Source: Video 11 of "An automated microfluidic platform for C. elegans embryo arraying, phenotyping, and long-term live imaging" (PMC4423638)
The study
The authors build a PDMS-on-glass chip in which C. elegans are cultured and their naturally laid embryos are carried by flow into an array of small traps (micro-incubators) for long-term imaging. Flow is driven by external syringe pumps, with no active parts on the chip.

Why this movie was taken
Trapping depends on flow through the incubators, so the forces on animals and embryos matter for the design. This movie concerns high fluidic pressures. Transmitted light, no fluorescent marker. Right: part of the worm culture chamber with worms. Centre: the branching channels of the embryo transfer filter. Left: part of the serpentine channel of the embryo-incubator array, with an incubator at each short connection between neighbouring branches. The final incubator design is about 35 µm wide and 38 µm long. Printed clock 0.0 to 11.2 s, about 0.2 s per frame; scale bar 200 µm. Strain, flow rate and exact pressure are not given in the available text.

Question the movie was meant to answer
What happens, if anything, to worms in the chamber and embryos in the incubators under high fluidic pressure?

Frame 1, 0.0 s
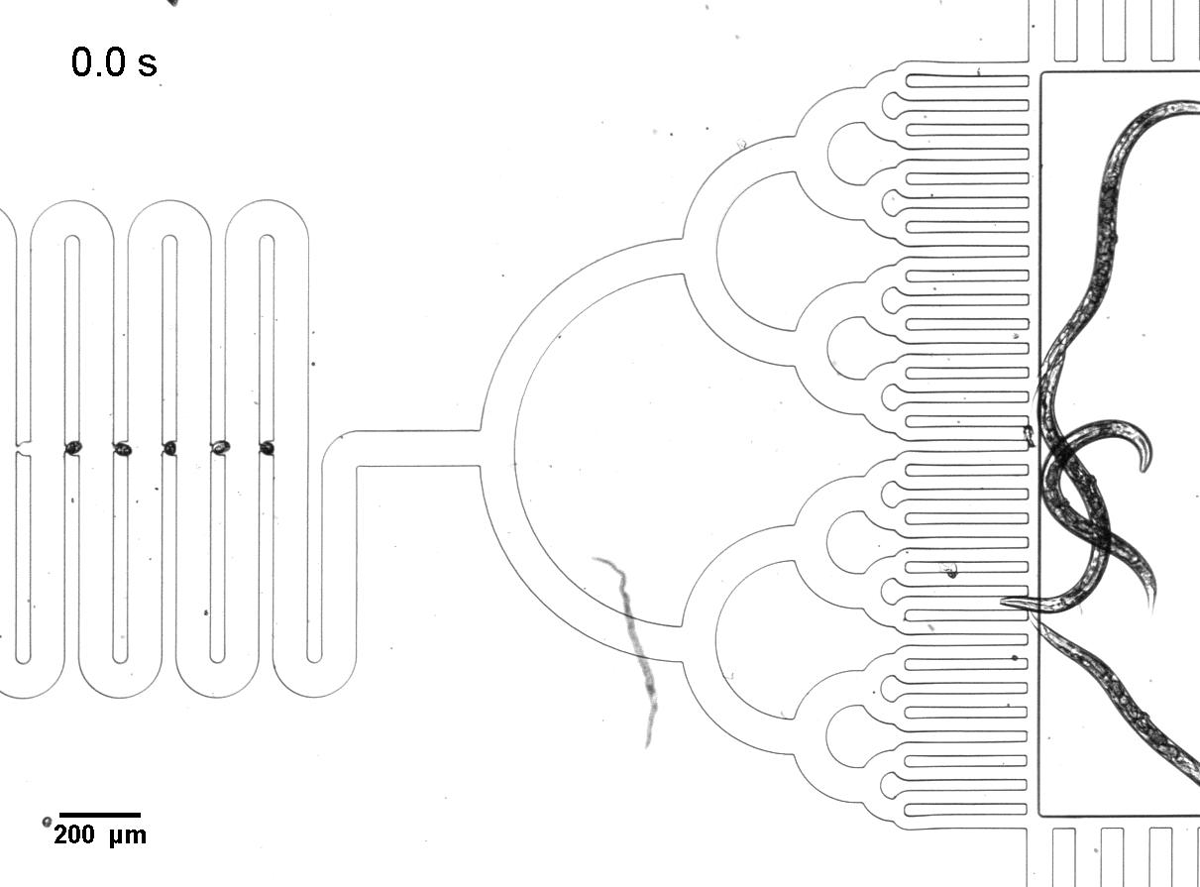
The system pairs adult *C. elegans* with the embryos they lay, and fluid drag acts on both. An adult is a soft hydrostat: pressurised body fluid is held in by muscle and a flexible collagen cuticle, so the animal bends and deforms. An embryo is sealed in a stiffer, chitin-containing eggshell of about 50 by 30 µm. The transfer filter exploits this difference in size, since its narrow channels should pass eggs but hold back adult bodies. Flow then carries eggs into the serpentine, where each empty incubator draws fluid through its short connection. A lodged egg largely plugs that path, sending later eggs onward. The test is whether high pressure defeats these limits by forcing adults into the filter or eggs through their traps.

At the start, both barriers hold. The five incubators nearest the filter each contain an embryo and the next one is empty, as expected from filling in order. Several adults lie tangled against the filter, their bodies intact, with rounded internal profiles that are probably eggs in the uterus. One animal already has a tapered end, probably the head, inside a filter channel; suction or its own exploration could have put it there. A single frame cannot show how strong the flow is.

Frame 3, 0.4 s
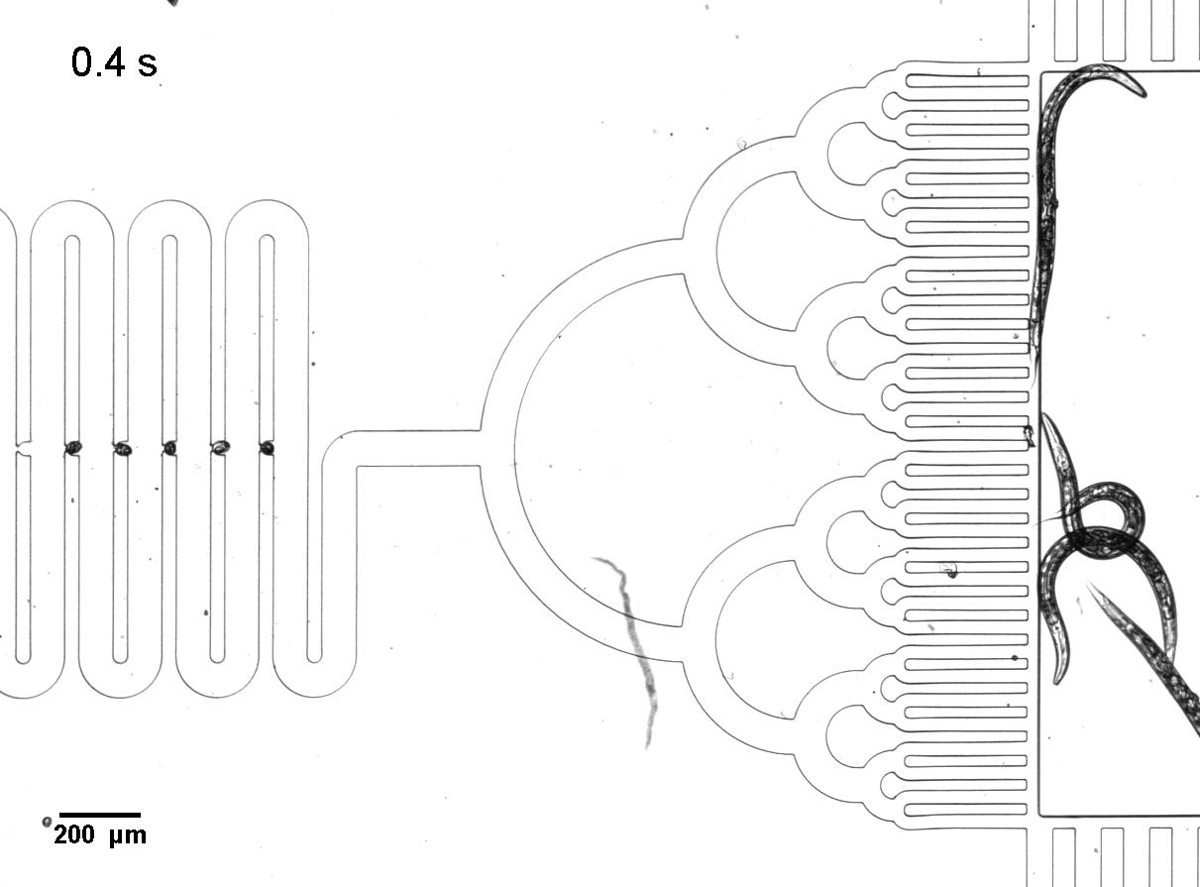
The adults are alive and swimming, and muscle still beats drag here. Each body reshapes completely within 0.2 s, which fits the roughly 2 Hz thrashing known for *C. elegans* in liquid, where dorsal and ventral body-wall muscles contract alternately and bend the pressurised body. Simple suction should pull every animal toward the filter, yet the animals move in different directions: one coils into a near-complete ring and opens again, and the lowest one swings its fine tail away from the barrier.

The animal whose tip was inside a channel pulls it out. It was therefore not firmly held, which favours exploration or weak suction over strong drag. The uppermost adult does end up lying flat along the filter, with its tail near the channel mouths; flow may be pressing it there, but its own bending could do the same.

All five embryos stay in their incubators with no visible shift, and the sixth remains empty, so neither barrier has failed.

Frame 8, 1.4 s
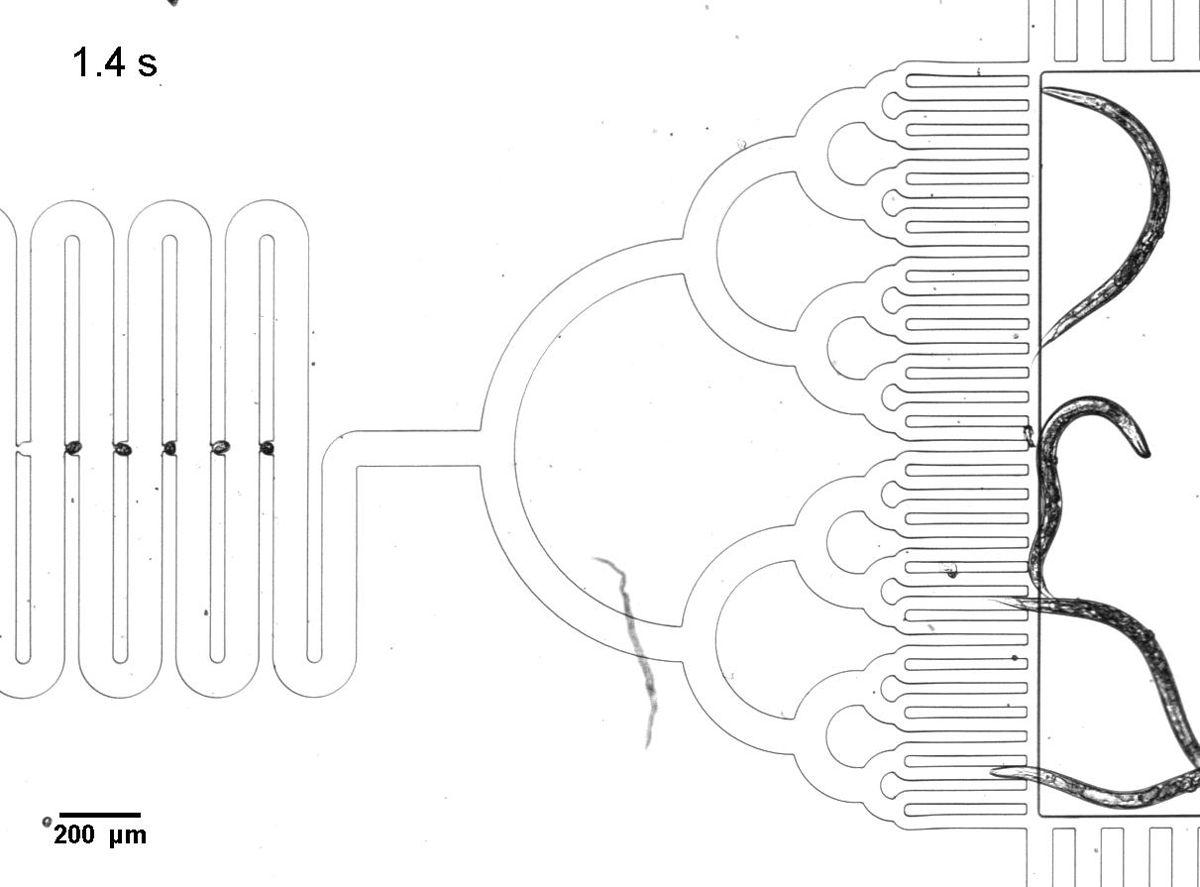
Swimming muscle still explains where the adults end up, and nothing here yet shows flow pulling them. The uppermost animal keeps its tail at the barrier, shifting somewhat along it, while its front half sweeps widely through the chamber. Flow could be drawing in the narrow, weakly driven tail, but a swimming worm beside a wall would look similar.

Heads and tails fit the channels, about 34 µm wide, because they taper; the egg-bearing midbody is far wider. One adult puts its head into a channel at 0.6 s and has it out by 0.8 s, so that entry is reversible. By 1.4 s, the same animal's tail probably lies about 100 µm inside another channel, and a blunter end, probably the head of an animal that entered from outside the view, is about as deep lower down. Neither midbody has followed, and both bodies look intact.

All five embryos remain seated in their incubators, with no visible squeezing or shift, and the soft chamber walls have not bulged, so the pressure has not measurably risen.

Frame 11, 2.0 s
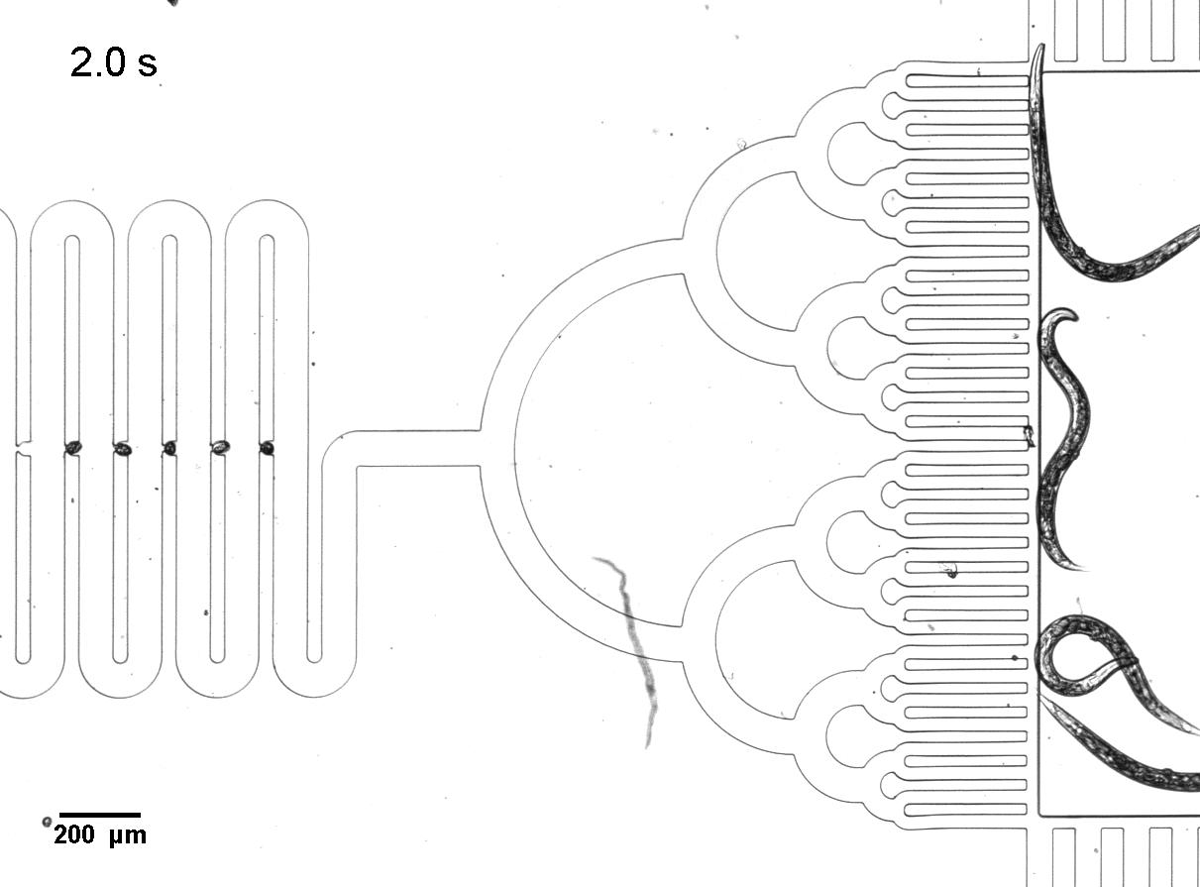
Muscle still governs where the adults go, and the filter does not hold them. Both animals whose ends lay about 100 µm inside channels at 1.4 s were out 0.2 s later. That is within half a swimming stroke, so body-wall bending probably levered the ends free and any suction on them was weak. One of these animals then folds its head back at the barrier into a closed loop by 2.0 s. Such a deep bend needs strong one-sided contraction and an intact, pressurised body.

The uppermost adult first pushes its head past the chamber corner into the space beside the filter, then swings its tail off the barrier and out of view. This weakens my earlier suggestion that flow was holding its tail. The animal below it keeps its rear half near the barrier, but its head touches a channel mouth and curls away again.

All five embryos remain in place, so pressure has still not visibly moved them.

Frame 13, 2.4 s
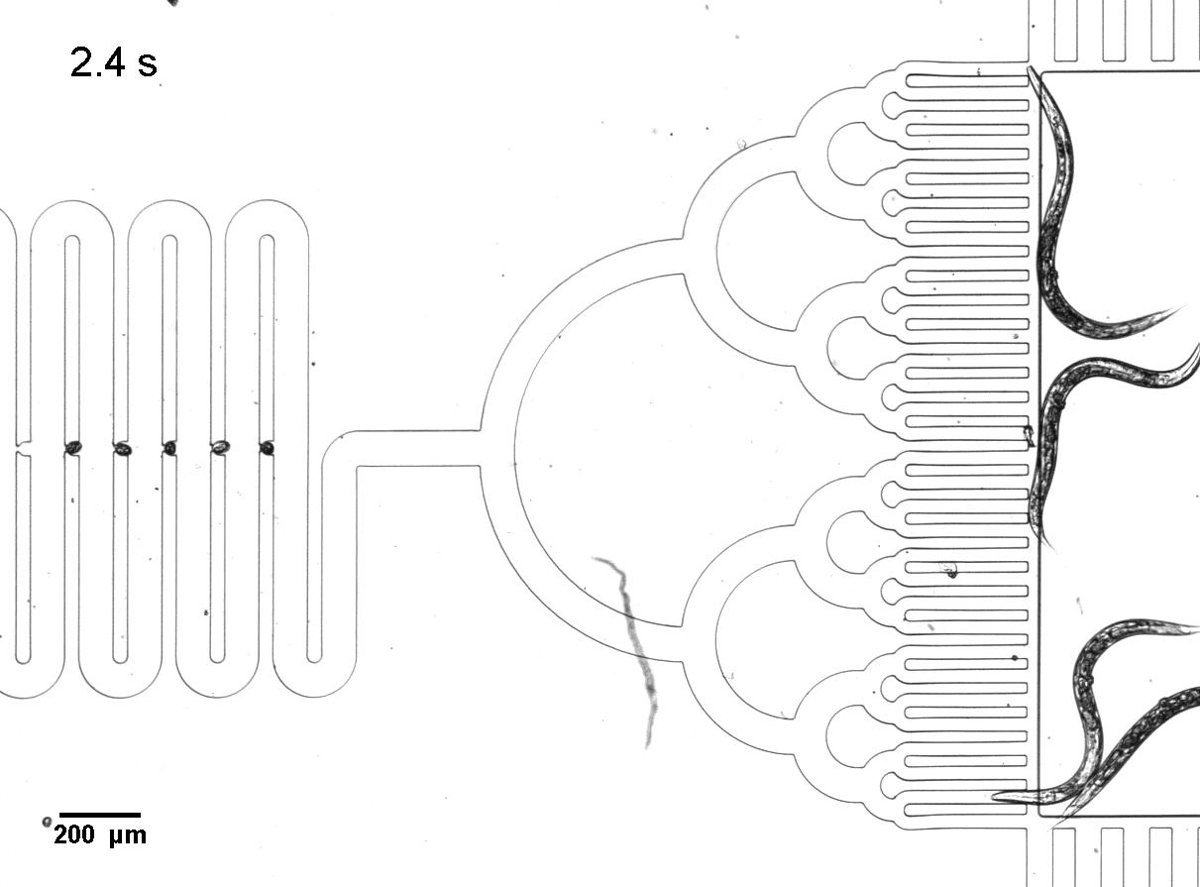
Swimming muscle, rather than drag, still seems to put the adults' ends into the filter. The looped animal uncoils within 0.2 s, which swings its head along the barrier to the lowest channels, and by 2.4 s the head lies roughly 90 µm inside one. The entry follows its own unbending, although suction may have helped over the last stretch. The wider, egg-bearing body stays in the chamber. Its neighbour's fine end, probably the tail, touches the lowest channel mouth at 2.2 s and is out again by 2.4 s.

The uppermost adult bows its midbody into the chamber and then back against the barrier, the reversal expected when dorsal and ventral muscles alternate. The animal below sweeps its head outward while its rear stays at the barrier. Flow could be pinning that rear, but a posterior with a smaller swing would look the same.

All five embryos remain seated, and the sixth incubator is still empty.

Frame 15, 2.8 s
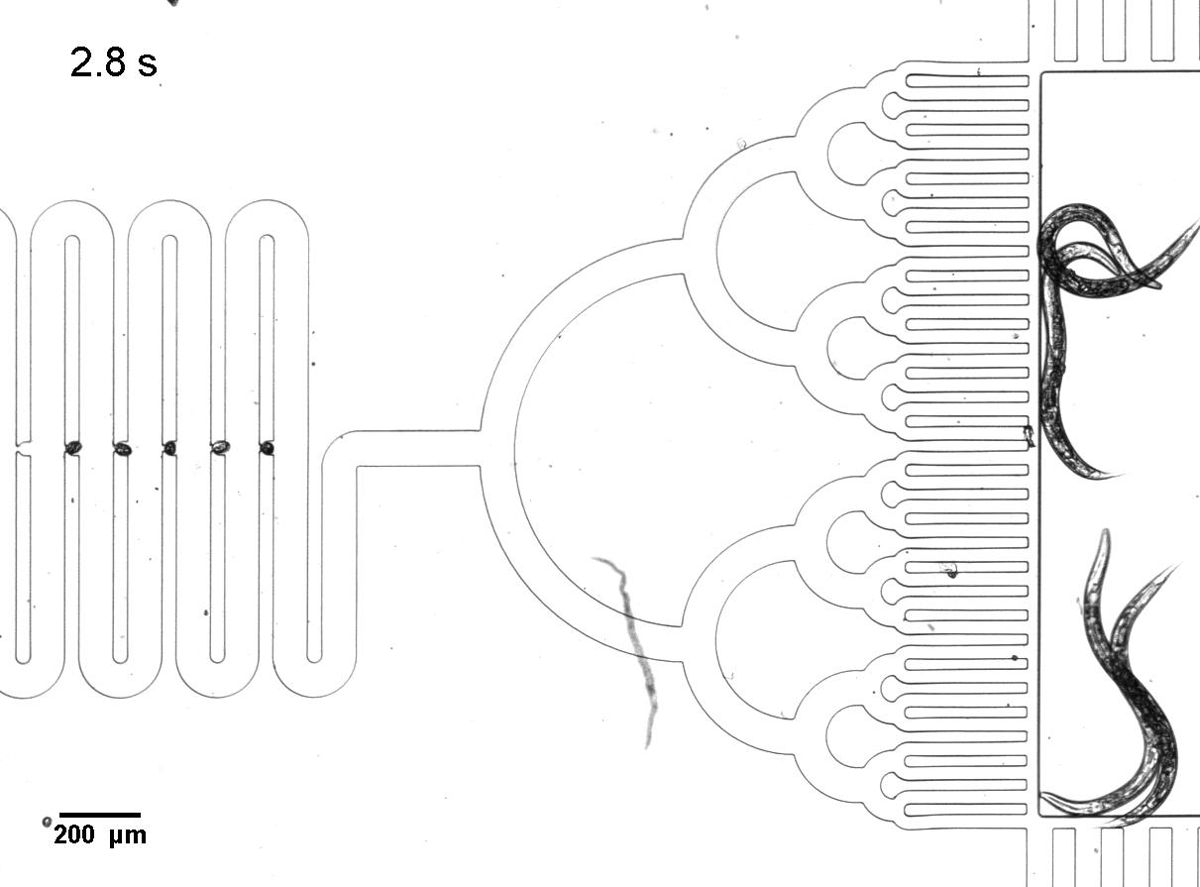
Muscle again frees an animal from the filter. The lower adult keeps its head about 80–90 µm inside a channel through 2.6 s while the rest of its body swings toward the chamber floor, and by 2.8 s the head is back in the chamber. The withdrawal comes as the body bends strongly, so the bend probably pulled the head out, overcoming any suction. It ends up bent alongside its neighbour.

The second adult's rear was probably not pinned, as I had allowed at 2.4 s. By 2.8 s its tail has moved over 100 µm along the barrier and curled into the chamber, as its front half comes to lie against the barrier. The uppermost adult pulls its head from the chamber corner and rolls it back toward its own midbody in a tight loop, overlapping the second adult's front end. Such deep bends show vigorous, one-sided contraction, with no visible sign of injury.

All five embryos remain seated and undistorted at this resolution, so neither barrier has failed.

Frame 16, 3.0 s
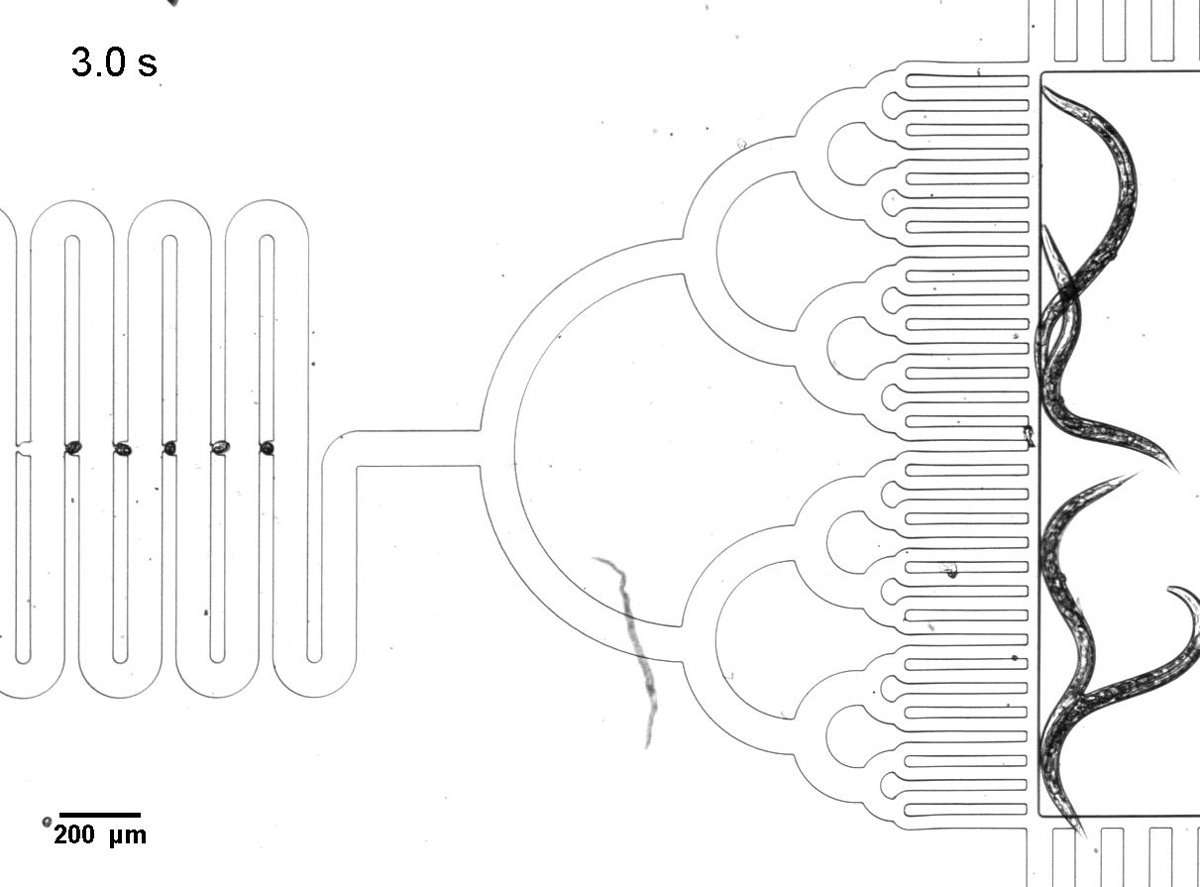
Swimming muscle reshapes the adults again, and the wide midbodies now meet the filter without being drawn in. In the lower pair, the curve that bulged into the chamber at 2.8 s has reversed by 3.0 s, carrying the bodies roughly 300 µm to the barrier. A reversal within 0.2 s fits about half a swimming stroke, as dorsal and ventral muscles swap roles. Flow toward the filter may add to the movement, but one animal's front half peels away and curls its head into the chamber, so drag does not dominate. Contact between neighbours may help align their bends, as reported in crowded *C. elegans*.

The tight loop in the upper pair opens into broad curves, showing that it was a reversible bend. The two bodies still cross, so I cannot assign every end. Midbodies lie across several channel mouths, none visibly squeezed inside, and all tapered ends appear to be out of the filter channels.

All five embryos remain seated.

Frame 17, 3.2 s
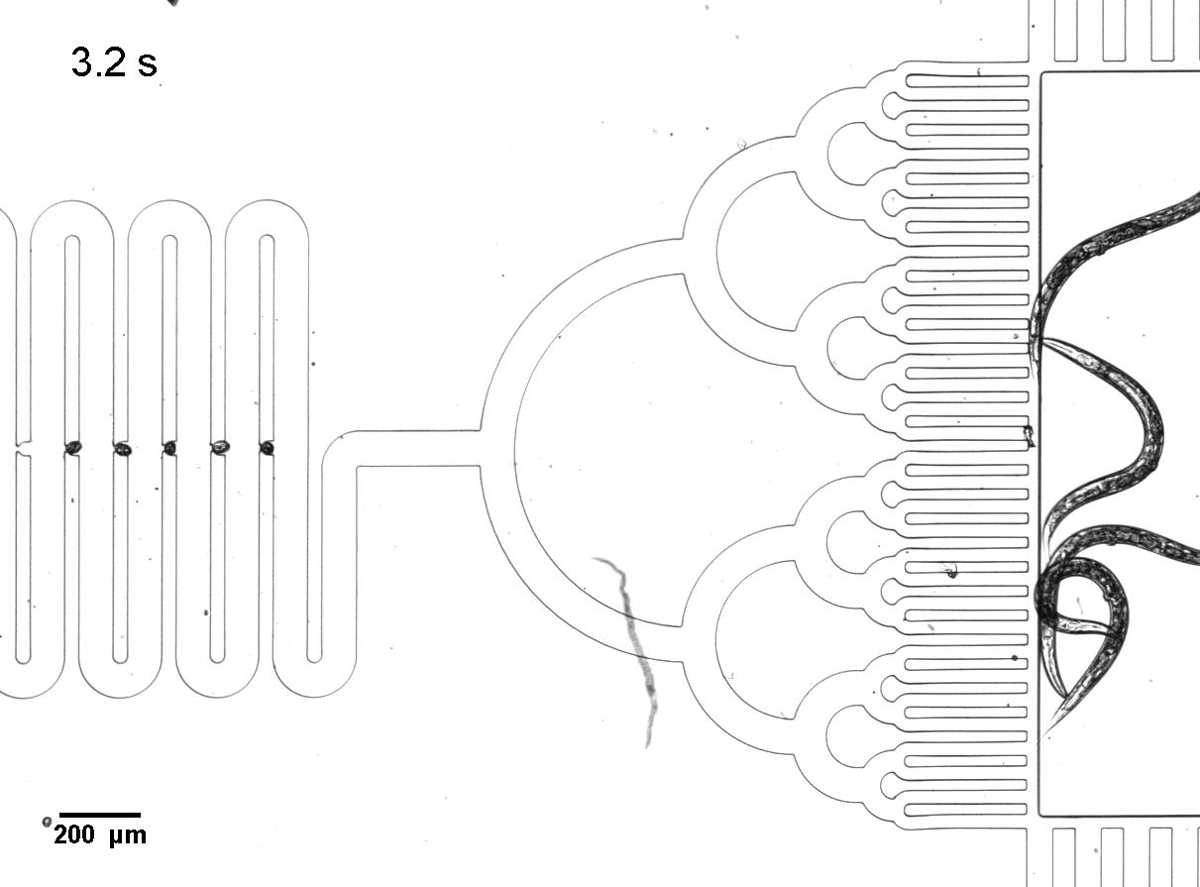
Body-wall muscle redraws all four adults within 0.2 s, and no tapered end has entered a filter channel. The second adult probably reverses its bend: the midbody that lay near the barrier now bows almost 300 µm into the chamber, against any pull toward the filter, while both ends stay near the barrier. The uppermost adult swings its front half out of view, leaving a slender end, probably the tail, in the narrow gap across the channel mouths. Flow could be holding it there, but so could contact with the wall.

In the lower pair, one adult folds into a tight loop while its neighbour extends out of view, so any contact-driven alignment did not last. A small midbody bump inside the loop may be the vulva, which would make this a ventral bend. Crossing bodies make the lower ends hard to assign, but the cuticles look intact.

All five embryos remain seated.

